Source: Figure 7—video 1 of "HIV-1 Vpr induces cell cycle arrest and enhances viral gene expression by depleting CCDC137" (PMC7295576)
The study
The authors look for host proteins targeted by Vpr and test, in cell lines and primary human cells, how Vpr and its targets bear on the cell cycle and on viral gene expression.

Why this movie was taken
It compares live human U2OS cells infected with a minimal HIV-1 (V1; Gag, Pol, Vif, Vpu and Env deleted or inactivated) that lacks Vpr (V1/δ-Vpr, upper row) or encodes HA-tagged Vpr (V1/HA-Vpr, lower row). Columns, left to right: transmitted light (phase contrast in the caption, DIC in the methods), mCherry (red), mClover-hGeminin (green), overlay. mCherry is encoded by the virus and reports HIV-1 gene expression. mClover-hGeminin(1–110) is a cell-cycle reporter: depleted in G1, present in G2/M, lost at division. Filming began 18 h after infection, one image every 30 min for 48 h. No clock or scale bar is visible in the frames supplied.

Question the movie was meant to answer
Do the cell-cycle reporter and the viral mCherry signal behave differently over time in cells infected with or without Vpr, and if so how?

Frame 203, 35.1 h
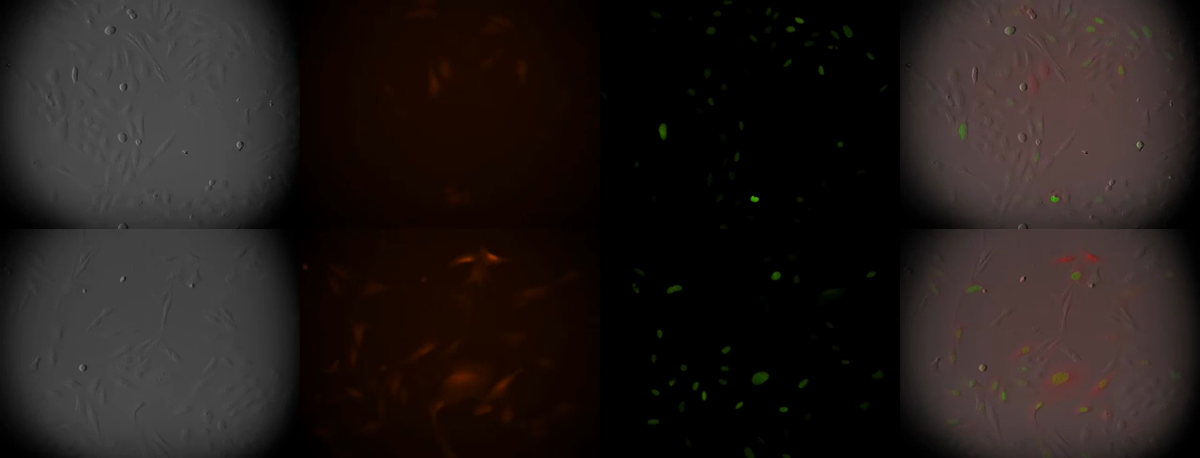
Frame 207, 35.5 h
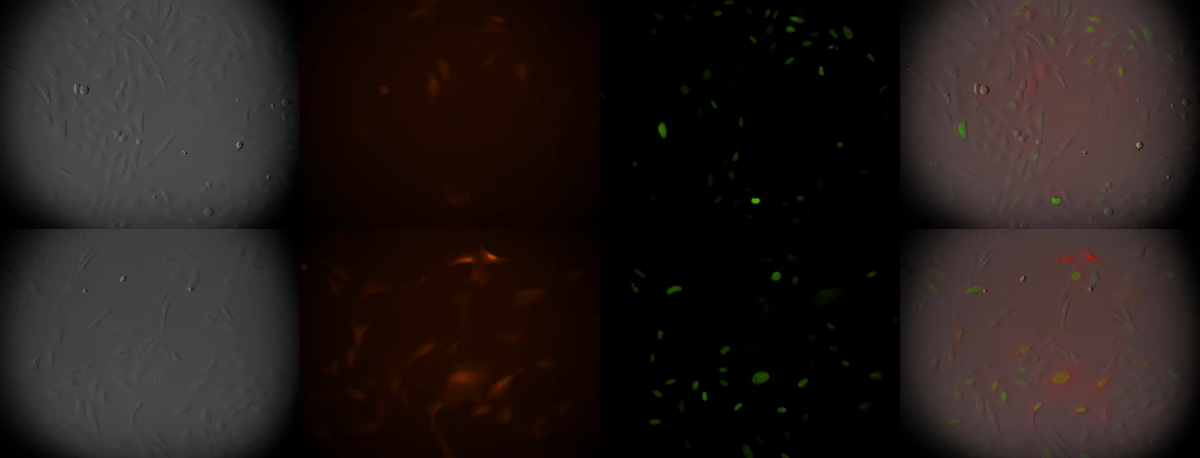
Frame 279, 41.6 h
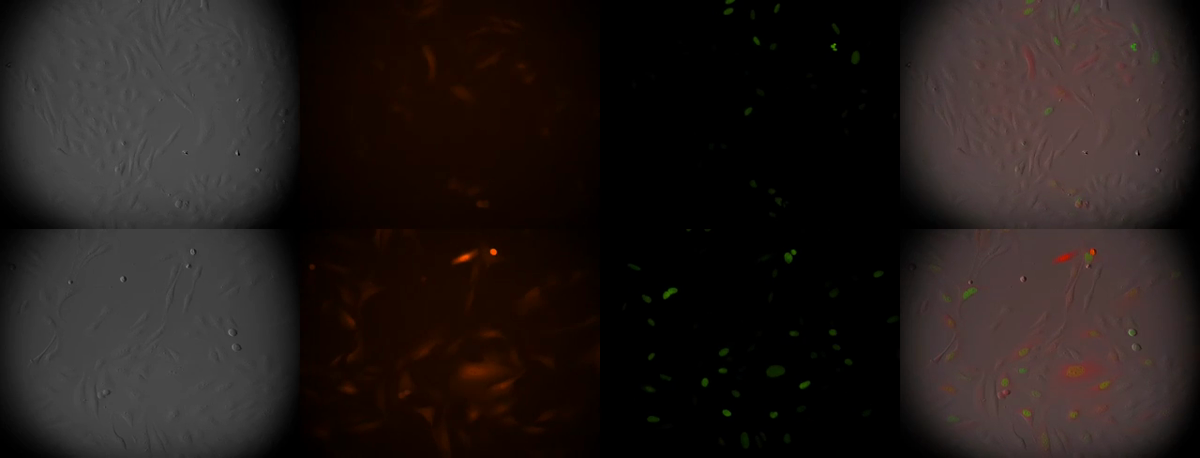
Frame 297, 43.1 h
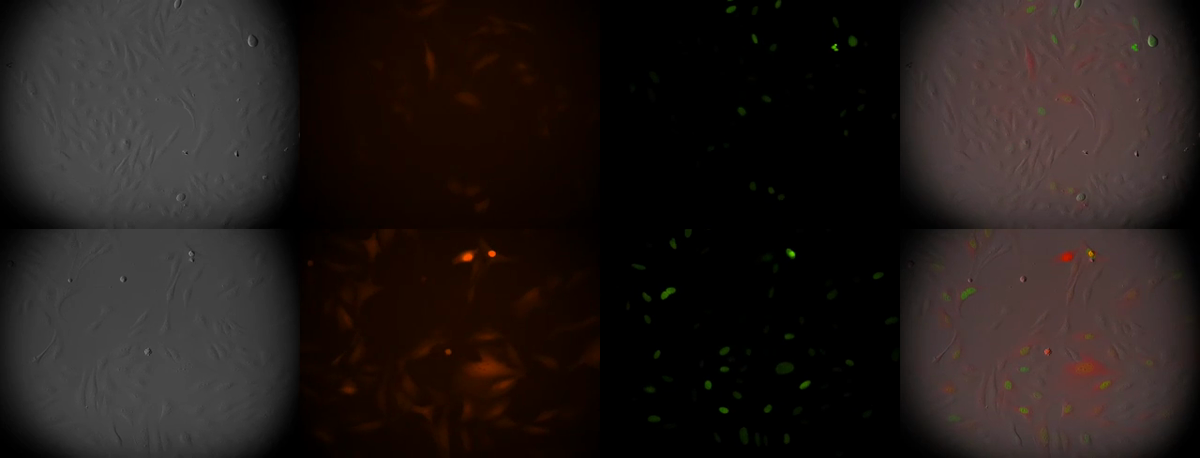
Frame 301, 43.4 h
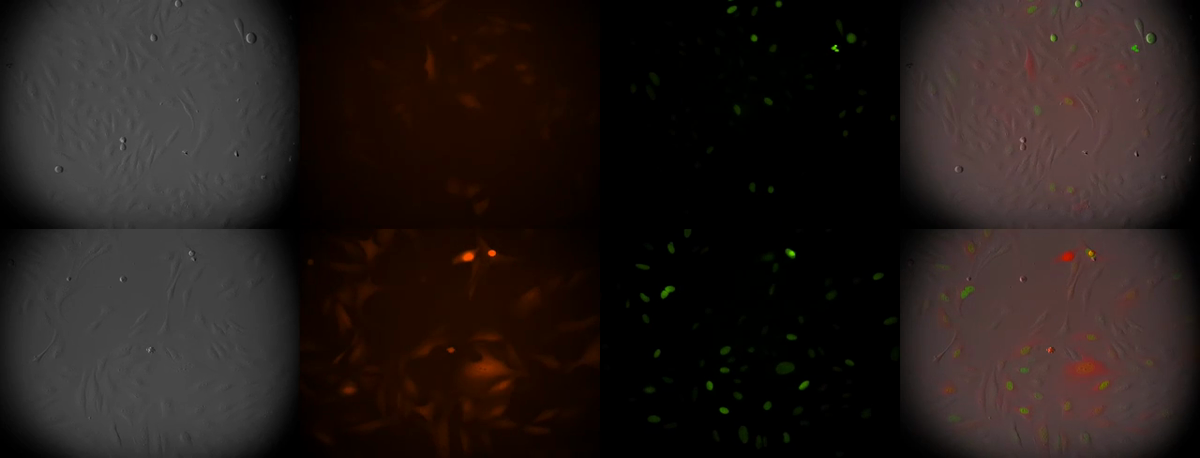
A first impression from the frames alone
Large virus-expressing cell loses most of its nuclear geminin and rebuilds it without mitosis. Seen: nuclear geminin is high from 18 h, falls to about a quarter of its 36 h level by 46-50 h, then returns to its starting brightness by about 65 h in a nucleus more than twice its starting area. The cell stays spread throughout and neighbouring nuclei stay bright during the dip, so bleaching is unlikely. Established: geminin is an APC/C substrate that is normally cleared at mitotic exit and into G1. Inference: Vpr arrest may be leaky, with APC/C-Cdh1 switching on in interphase and S phase then restarting, so a cell could become 8N while scoring as G2-arrested in a snapshot. Fall in reporter synthesis or nuclear flattening are alternatives. It is one cell, and its nucleus was already large at 18 h.

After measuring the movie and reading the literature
Large infected cell resets without visible division
In one large cell carrying HIV-1 with Vpr, a cell-cycle marker expected to stay high during arrest drained away over about seven hours and then returned to at least its old level in a growing nucleus with no visible division; whether DNA was copied again, and whether Vpr caused it, was not tested.

The decisive tests are missing: no DNA, EdU, PCNA or Cdt1 signal exists in these movies, so a second S phase and APC/C activity are inferred. The strong claim rests on 1 of 58 long Vpr-row tracks, with one weaker case.

Vpr is known for holding cells in G2, where the geminin reporter should stay high. In one large infected cell, integrated nuclear geminin sat near 8,700 units at 34-38 h, drained to about 2,450 by 46 h, stayed low for three hours, and rose to 13,900 by 66 h. Nuclear area was steady through most of the drain and grew by about a third in the refill, so flattening cannot explain the loss. Neighbours brightened and whole-image steps went upward, so bleaching cannot either. The same steps inflate the final level, and relative to neighbours it reached only 0.70. 'At least about its old level' is therefore as far as I go.

No mitosis was visible. The cell stayed spread with one sharp nucleus in every half-hour image. A second cell in the row shows what failed mitosis looks like: green floods the cytoplasm, then one nucleus re-forms. The large cell showed only a faint ring signal at 35.6-39.4 h, beginning with a brightness step.

The slow loss fits G2 exit without mitosis, which takes over four hours in damaged RPE1 cells; 15 of 16 no-Vpr losses here took 1.5 h or less. A strict screen gave 7 of 72 Vpr-row nuclei and 1 of 83 without Vpr. Only five of the seven look clean, two of those have weak mCherry, and four do not refill. The no-Vpr case is genuine and shows no mCherry. Slow loss thus needs no Vpr, and one field per condition cannot settle a difference. The other two geminin movies gave no clean repeat.

The large nucleus predates visible viral expression, so spontaneous cycling of a giant U2OS cell is a serious rival, as is a lapse in reporter synthesis.

The paper reports accumulation and retention of geminin, not this behaviour, in the text and figures I opened; several other figures were not opened. The nearest work, PMC3899331, saw Vpr cells lose geminin without division through failed mitosis. Mitotic bypass with endoreduplication is known in other settings. What may be new is an interphase version in a Vpr cell, as one example for follow-up.

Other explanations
1. Lower reporter synthesis or general turnover, then recovery. For: slow fall (half-life 4.5 h), and no degradation test. Against: mCherry rises and neighbours do not dip, but mCherry has another promoter and is stable, so this is weak. About 0.25.
2. Mitotic slippage. For: track 6 in the same row does this; faint ring signal at 35.6-39.4 h in the large cell. Against: no diffuse-green image, rounding or loss of granules; the ring signal begins with a whole-image brightness step and the nucleus stays sharp. About 0.05.
3. Spontaneous cycling of an already large, perhaps polyploid U2OS cell, independent of Vpr. For: nucleus 96 px at 18 h, before visible mCherry; slow loss also in no-Vpr track 12. Against: smaller Vpr-row nuclei also fade slowly. Cannot be excluded; it shares the mechanism of the best reading.
4. Focus, flattening, bleaching, scaling or vignetting. Against: integrated signal falls at steady area, steps go upward, neighbours rise. Under 0.03 for the dip; scaling does affect the final height.
5. Track swap or overlap. Against: continuous position and shape in every image. Under 0.02.

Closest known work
Nearest: PMC3899331 (opened in passages). Same: Vpr, geminin reporter, time-lapse; about 8.1% of cells turn from geminin-positive to G1 colour without division. Differs: described as envelope breakdown and mis-segregation after rounding (as track 6), HeLa, transfection. Left as possibly new: an intact-looking interphase nucleus losing and regaining the reporter in a Vpr cell, in one cell.
PMC12316910 (opened in passages): damaged RPE1 cells bypass mitosis, geminin lost over more than 4 h; no virus, G1 arrest, no refill.
PMC5755723 (opened in passages): 14-3-3gamma, FUCCI, mitotic bypass then endoreduplication; no virus.
PMC12871375 (preprint, opened in passages): drugs lead to endocycling or slippage set by p21; no virus.
PMC5418196 (opened in passages; abstract): G2 exit and senescence after damage.
PMC10914751 (title and abstract only): Vpr, centrosome amplification and aneuploidy.

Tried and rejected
Dip screens gave many hits in the crowded CCDC137-shRNA movies; those inspected were mostly swaps, divisions, overlap or shallow; not all were inspected, so no rate is claimed. Vpr-row hits 28 and 75 (division or swap), 56 and 147 (edge) rejected; slow-loss hits 4 and 93 not cleared. Track 6 reclassified as failed mitosis. Bleaching and downward scaling rejected for the dip. Vpr-only slow loss rejected (track 12). 'Refilled past its old level' withdrawn as insecure. Searches on Vpr with polyploidy, re-replication or senescence showed no interphase bypass in titles or openings.

